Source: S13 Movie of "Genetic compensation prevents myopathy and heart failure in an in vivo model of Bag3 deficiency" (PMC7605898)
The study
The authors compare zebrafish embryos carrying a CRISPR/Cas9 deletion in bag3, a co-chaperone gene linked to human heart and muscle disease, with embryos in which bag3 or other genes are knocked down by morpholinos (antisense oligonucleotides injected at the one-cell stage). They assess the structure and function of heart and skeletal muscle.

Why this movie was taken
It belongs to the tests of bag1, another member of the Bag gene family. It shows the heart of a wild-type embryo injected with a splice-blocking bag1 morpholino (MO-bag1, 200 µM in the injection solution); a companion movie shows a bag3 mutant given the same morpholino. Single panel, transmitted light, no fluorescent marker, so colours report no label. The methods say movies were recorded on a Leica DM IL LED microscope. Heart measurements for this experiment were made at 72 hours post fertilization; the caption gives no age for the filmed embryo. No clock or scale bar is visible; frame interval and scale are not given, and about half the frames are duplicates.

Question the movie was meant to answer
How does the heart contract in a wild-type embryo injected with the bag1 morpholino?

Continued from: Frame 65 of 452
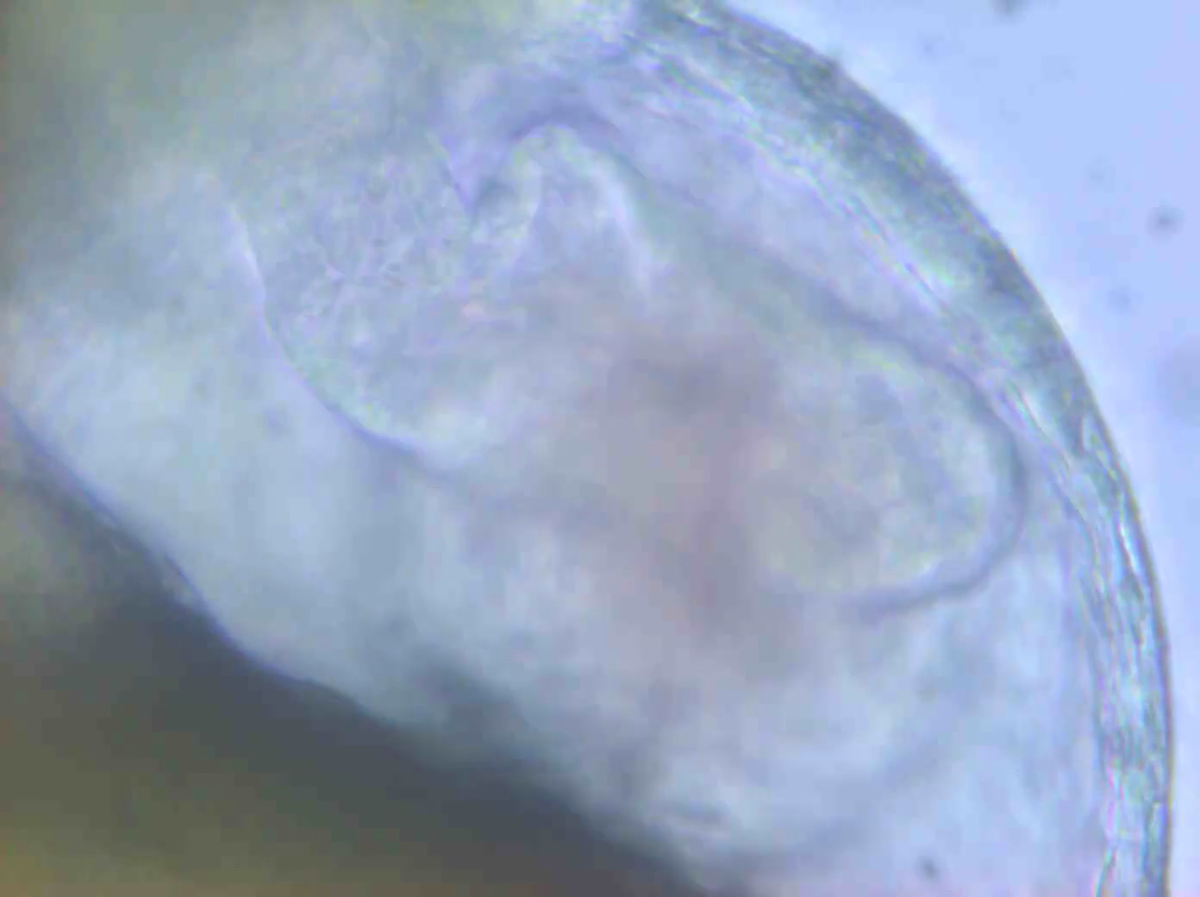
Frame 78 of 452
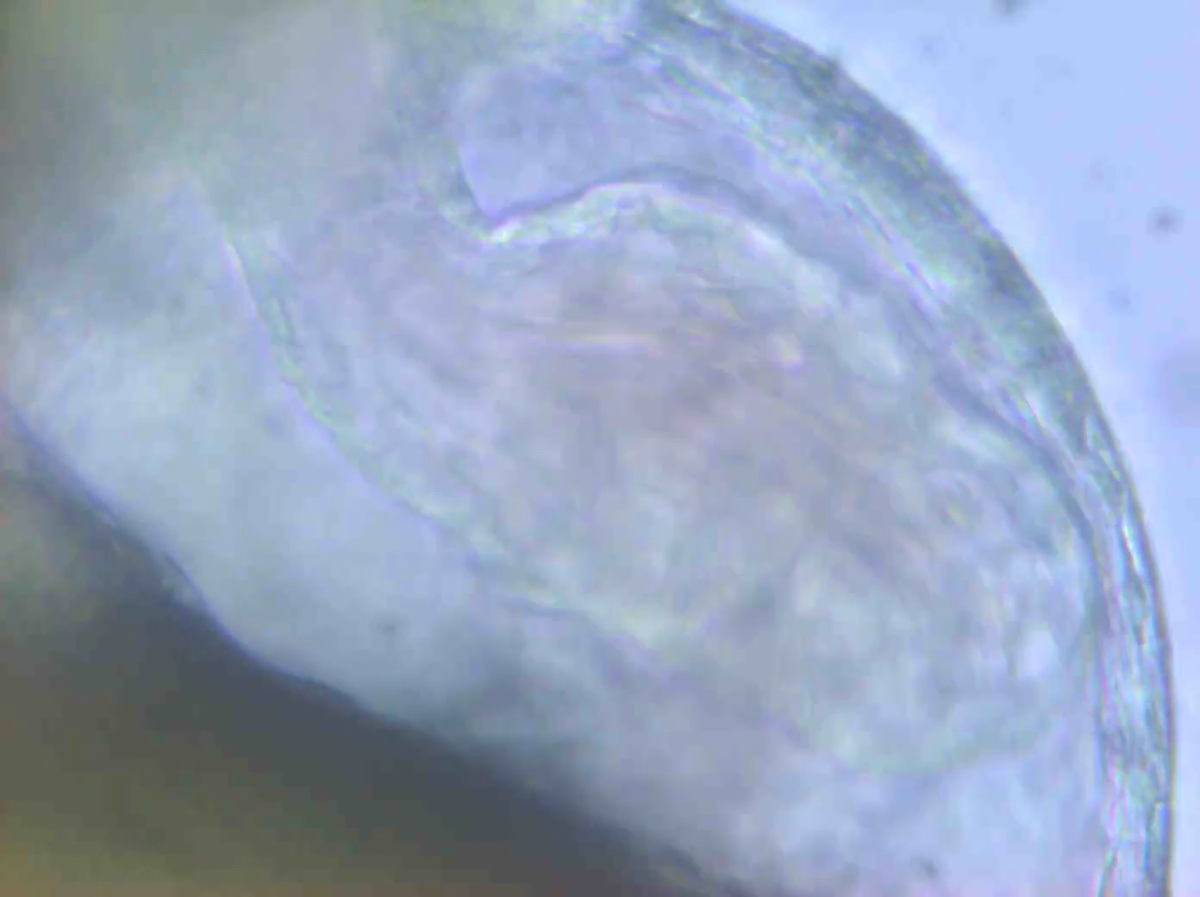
The ventricle relaxes and refills for a second time and has probably begun to eject again by the end of the interval, so contraction and refilling both repeat in this heart with the bag1 morpholino. The end-systolic shape persists to frame 69, with its sharp dome and narrow rounded end. By frame 71 the dome is gone, the outer wall has swung back to a smooth arc, and short streaks and grains, almost certainly blood cells, fill the lumen near the notch. The reddish pool beside the yolk is now palest, which fits atrial emptying into the ventricle.

By frame 78 the rounded end and its adjoining yolk-side wall reach farther outward, but the cells near the notch are drawn into long streaks along the chamber axis, the wall beside the notch has moved inward, and reddish blood is returning beside the yolk. These changes match the start of ejection at frame 39 better than continued filling, so peak filling probably fell between the two images. The unchanged runs are repeated images, so two cycles still give no relaxation speed or test of regularity.

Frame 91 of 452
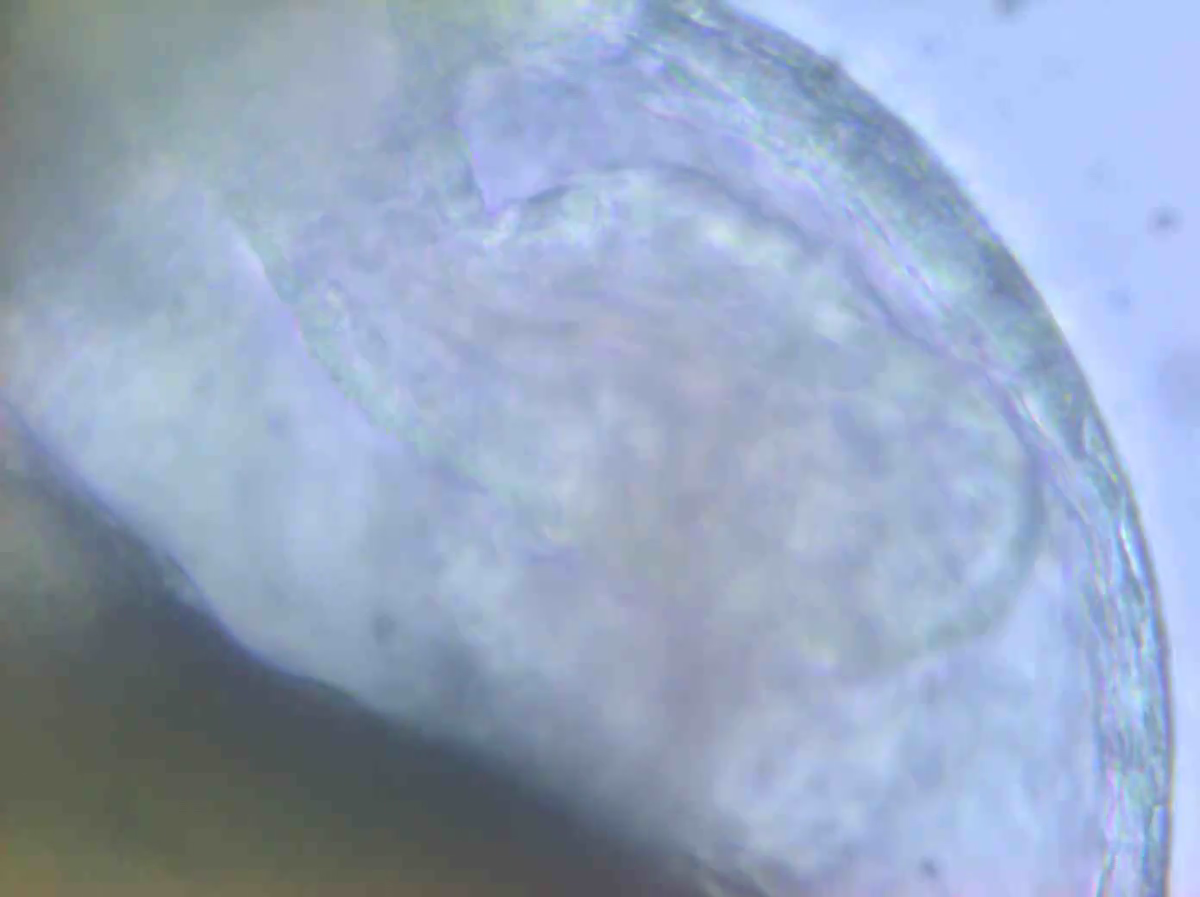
The ventricle contracts for a third time, again in the order seen before. The wide shape persists through frame 82. By frame 85 the rounded end and yolk-side wall have drawn inward, and blood near the notch is smeared into streaks along the long axis, fitting ejection toward the outflow. After matching frames to 89, frame 91 shows a large step: the rounded end has pulled well clear of the body wall, while the wall beside the notch has moved slightly outward, as it did before the late-systolic dome.

Shortening cardiomyocytes are probably driving blood toward that end.

The reddish tint now forms a band reaching toward the yolk, again consistent with atrial refilling or backflow. Three contractions show that beating is sustained with the bag1 morpholino, but the uneven frame spacing between onsets cannot be read as arrhythmia.

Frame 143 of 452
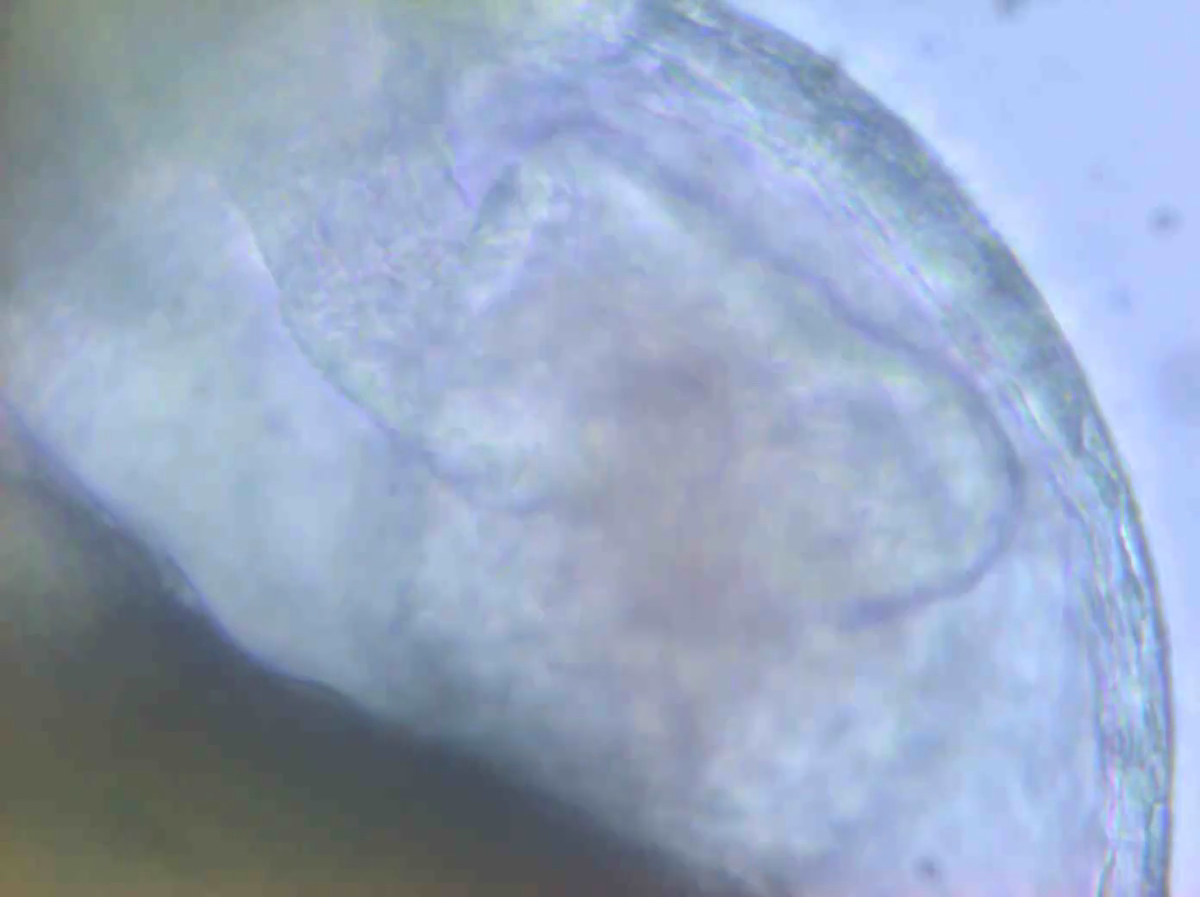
The ventricle completes its third contraction, refills, and contracts a fourth time, so the bag1-morpholino heart keeps repeating the same ordered beat. The end-systolic dome and narrow rounded end are present by frame 104. By frame 109 the lumen is broad and holds the reddish tint, while the region beside the yolk has cleared, again fitting atrial blood entering the relaxed ventricle.

At frame 119 the chamber is near its widest, with blood streaked along its long axis, probably as ejection begins. The rounded end then draws inward by frame 128, and by frame 143 the dome returns. The fine grain beyond the notch reappears with each dome in the same pattern, as fixed myocardium of the base or outflow wall would, so it does not show where the blood has gone. Forward ejection is inferred from the shrinking lumen and the streaks, and some atrioventricular backflow remains possible; backflow is common in zebrafish hearts before the valve forms (PMC2773122).

Similar end-systolic shapes at frames 65, 104 and 143 suggest a fairly even rhythm, although repeated images and the missing timebase prevent a rate or a firm test of regularity.

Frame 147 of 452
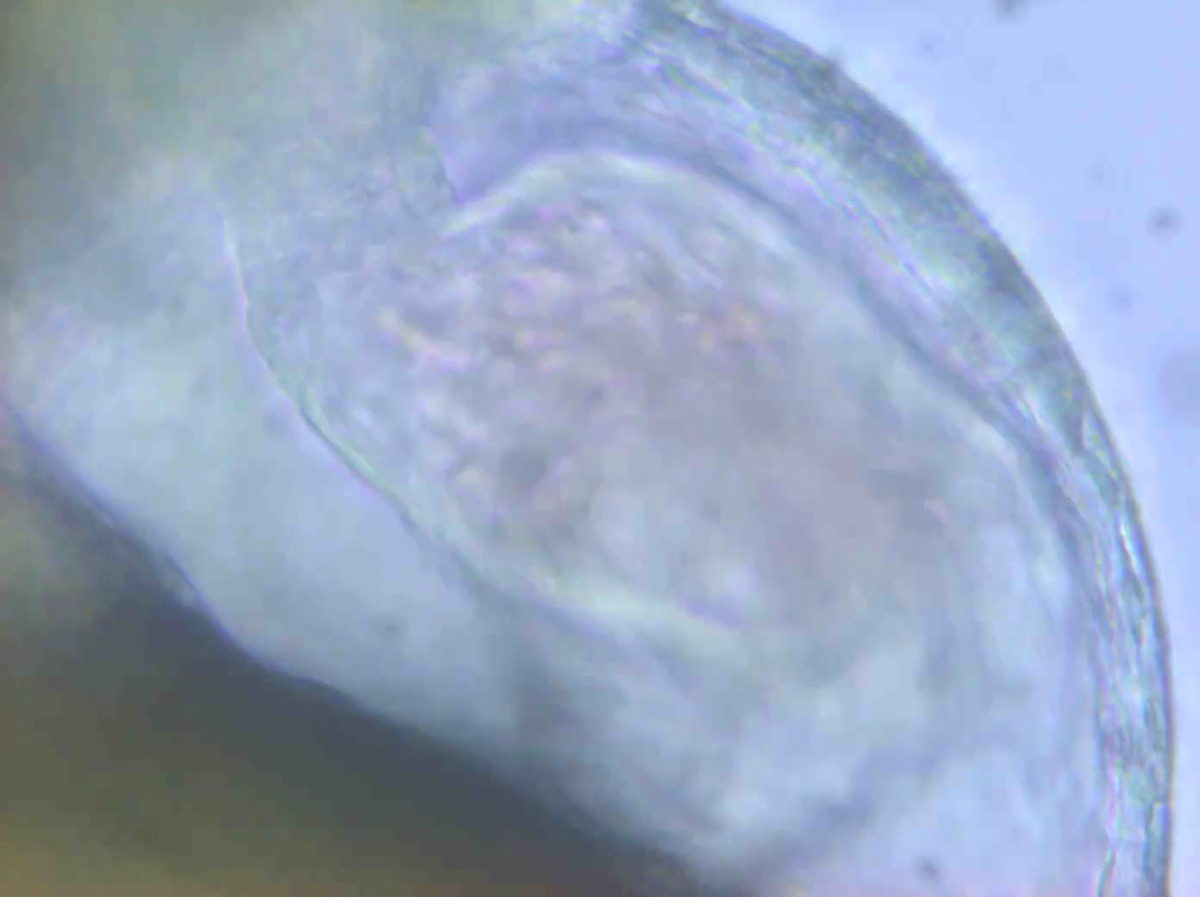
The ventricle relaxes for the fourth time and begins refilling, so diastole follows every contraction completed so far with the bag1 morpholino on board. The end-systolic shape persists through frame 146. At frame 147 the dome has gone, the outer wall again arcs close to the body wall, and the yolk-side wall has moved outward around a broad lumen. The reddish band near the yolk has thinned as this lumen gains blood, again fitting atrial emptying.

Discrete blood cells crowd the part of the lumen near the notch, while the rounded end is still pale and diffuse. The ventricle therefore probably fills from its base toward its apex, as expected if the inlet lies near the outflow, although focus could hide cells at the far end, and some could be returning from the outflow tract.

Relaxation falls within one frame step after repeated images, so its speed remains unmeasured. Its recurrence supports a sustained rhythm.

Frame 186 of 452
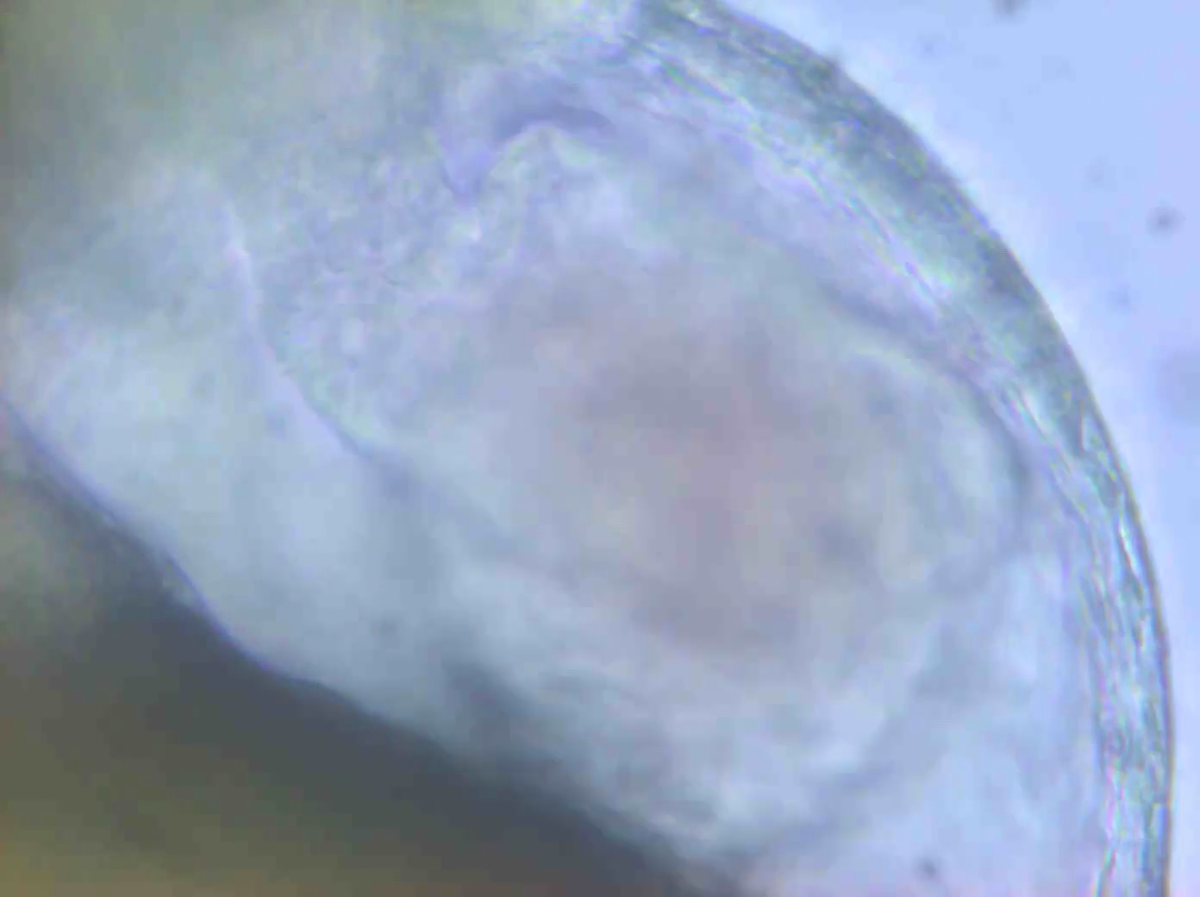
The ventricle completes its fourth refilling and contracts a fifth time, so the ordered beat persists with the bag1 morpholino on board. At frame 153 it is at its widest, with sharp blood cells packed near the notch and others now in the rounded end, supporting base-to-apex filling. By frame 160 they smear into long streaks as ejection begins, and through frame 179 the rounded end draws inward and its wall turns granular.

Meanwhile the reddish pool spreads toward the yolk, as expected of a refilling atrium. At frame 186 it withdraws into a compact, rounded mass, so the atrium is probably starting to contract, and the dome beside the notch is present in the same image. Early relaxation of the ventricular base could therefore shape the dome as well as late ejection pressure. Displacement by the contracting atrium would fit this image too, but in the second contraction the dome formed by frame 61, before the yolk-side blood withdrew, so it is the weaker explanation.

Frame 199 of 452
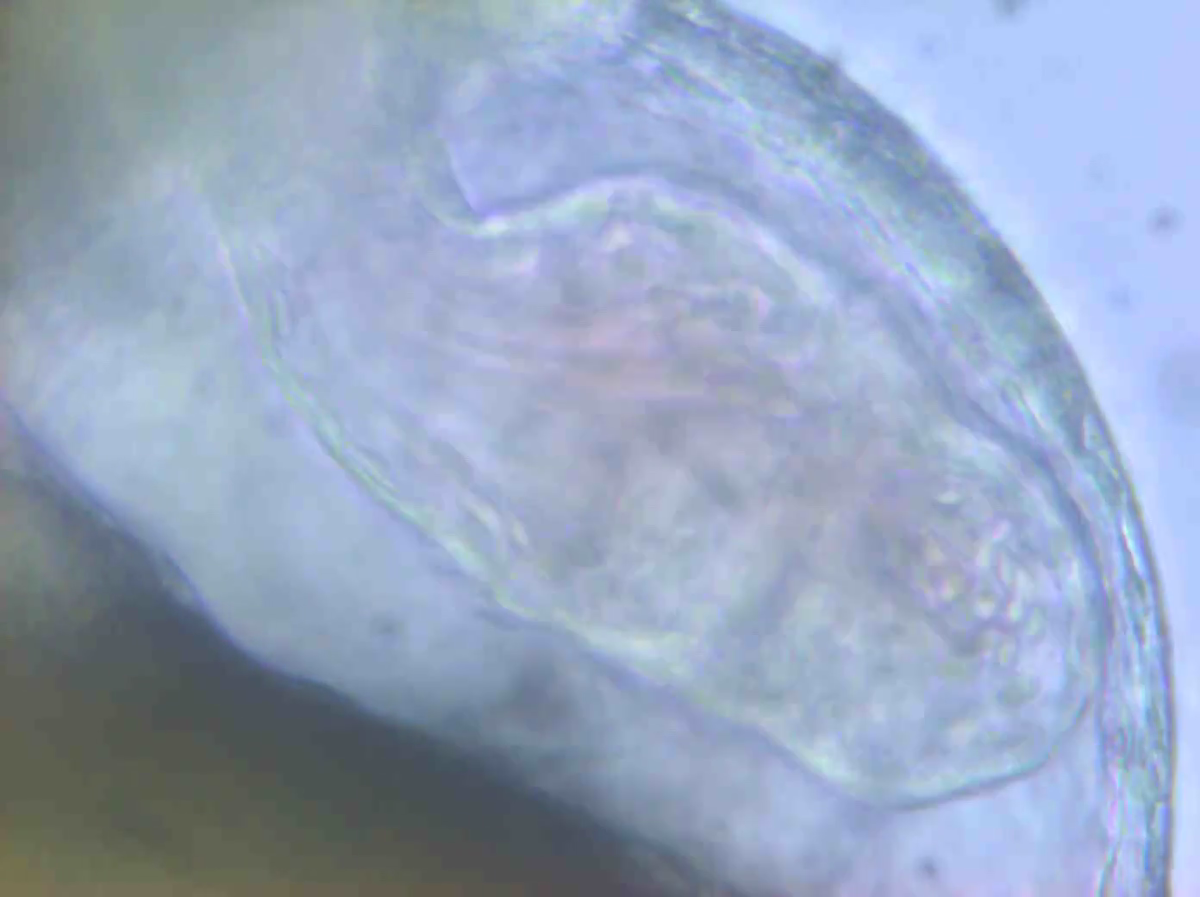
The ventricle relaxes and refills a fifth time, and blood then starts moving at its base while its apex is still full. The end-systolic shape persists through frame 190. By frame 193 the dome has gone, the lumen is broad and crowded with sharply resolved blood cells, and the compact reddish mass has dispersed. That supports the frame 186 suggestion that the atrium was starting to contract and empty into the ventricle.

Frames 193 to 197 match, probably as duplicates. At frame 199 the rounded apex bulges farther outward and holds distinct, slow cells, while those near the notch are smeared along the long axis and the wall there has moved slightly inward. Ejection is probably starting, with blood accelerating first near the outlet. A last push of atrial inflow, or a shift of the whole heart, could also explain it, because flow direction is unresolved. Frame 78 showed a similar pattern, so this sequence appears to recur with the bag1 morpholino on board.

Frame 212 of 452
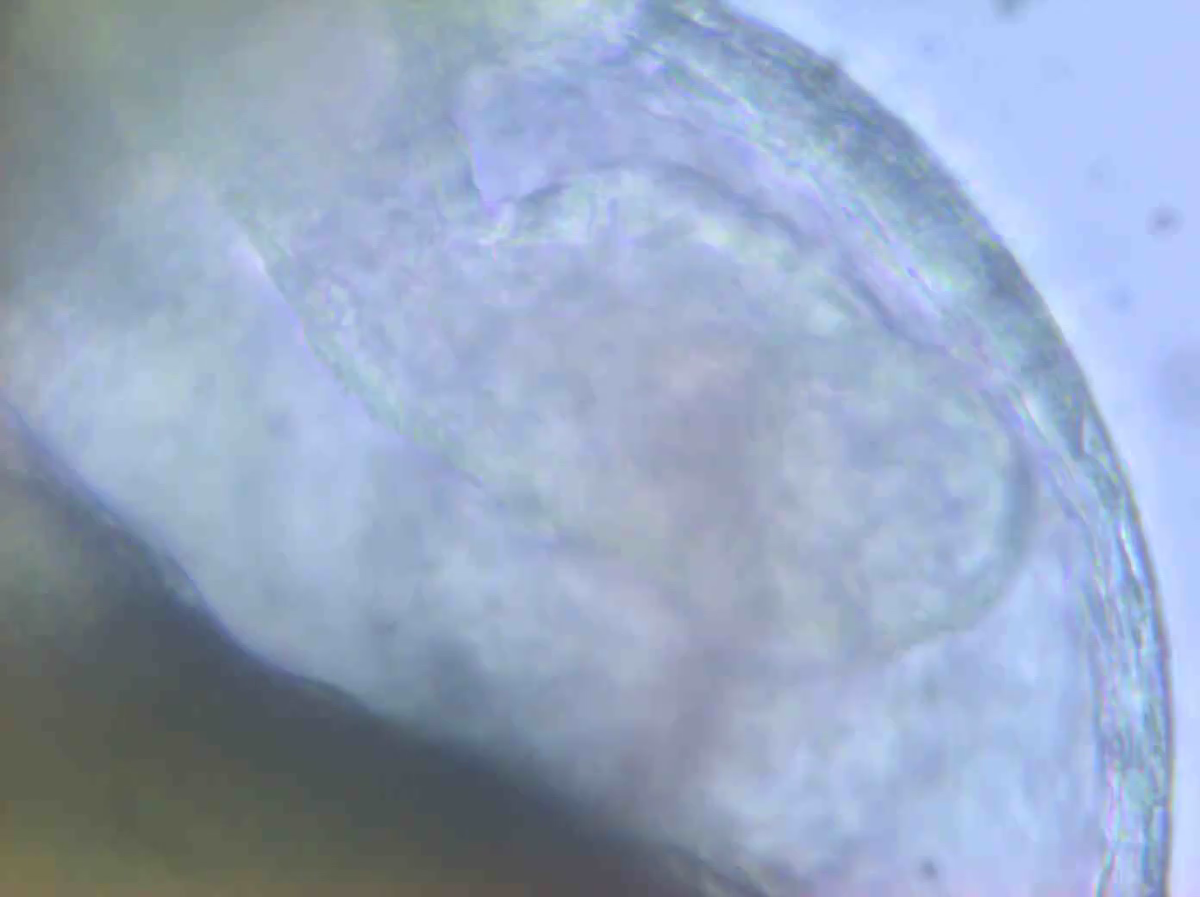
The ventricle contracts for a sixth time, so the frame 199 view that ejection was starting, rather than the heart merely shifting, now looks more likely. The wide shape lasts through frame 203. By frame 205 the apex and yolk-side wall have drawn inward, and the sharply resolved blood cells that filled the apex are gone as discrete shapes, either expelled or smeared by flow. After matching images to frame 210, the apex at frame 212 has pulled farther from the body wall and its myocardium looks granular, as expected when shortening cardiomyocytes close around a smaller lumen.

The reddish tint gathers into a band that continues past the ventricle's yolk-side edge. At least part of this blood therefore lies outside the ventricle, probably in the refilling atrium behind it, although atrioventricular backflow could add to it. Strong apical shortening thus recurs with the bag1 morpholino, but without a control its strength cannot be called normal.

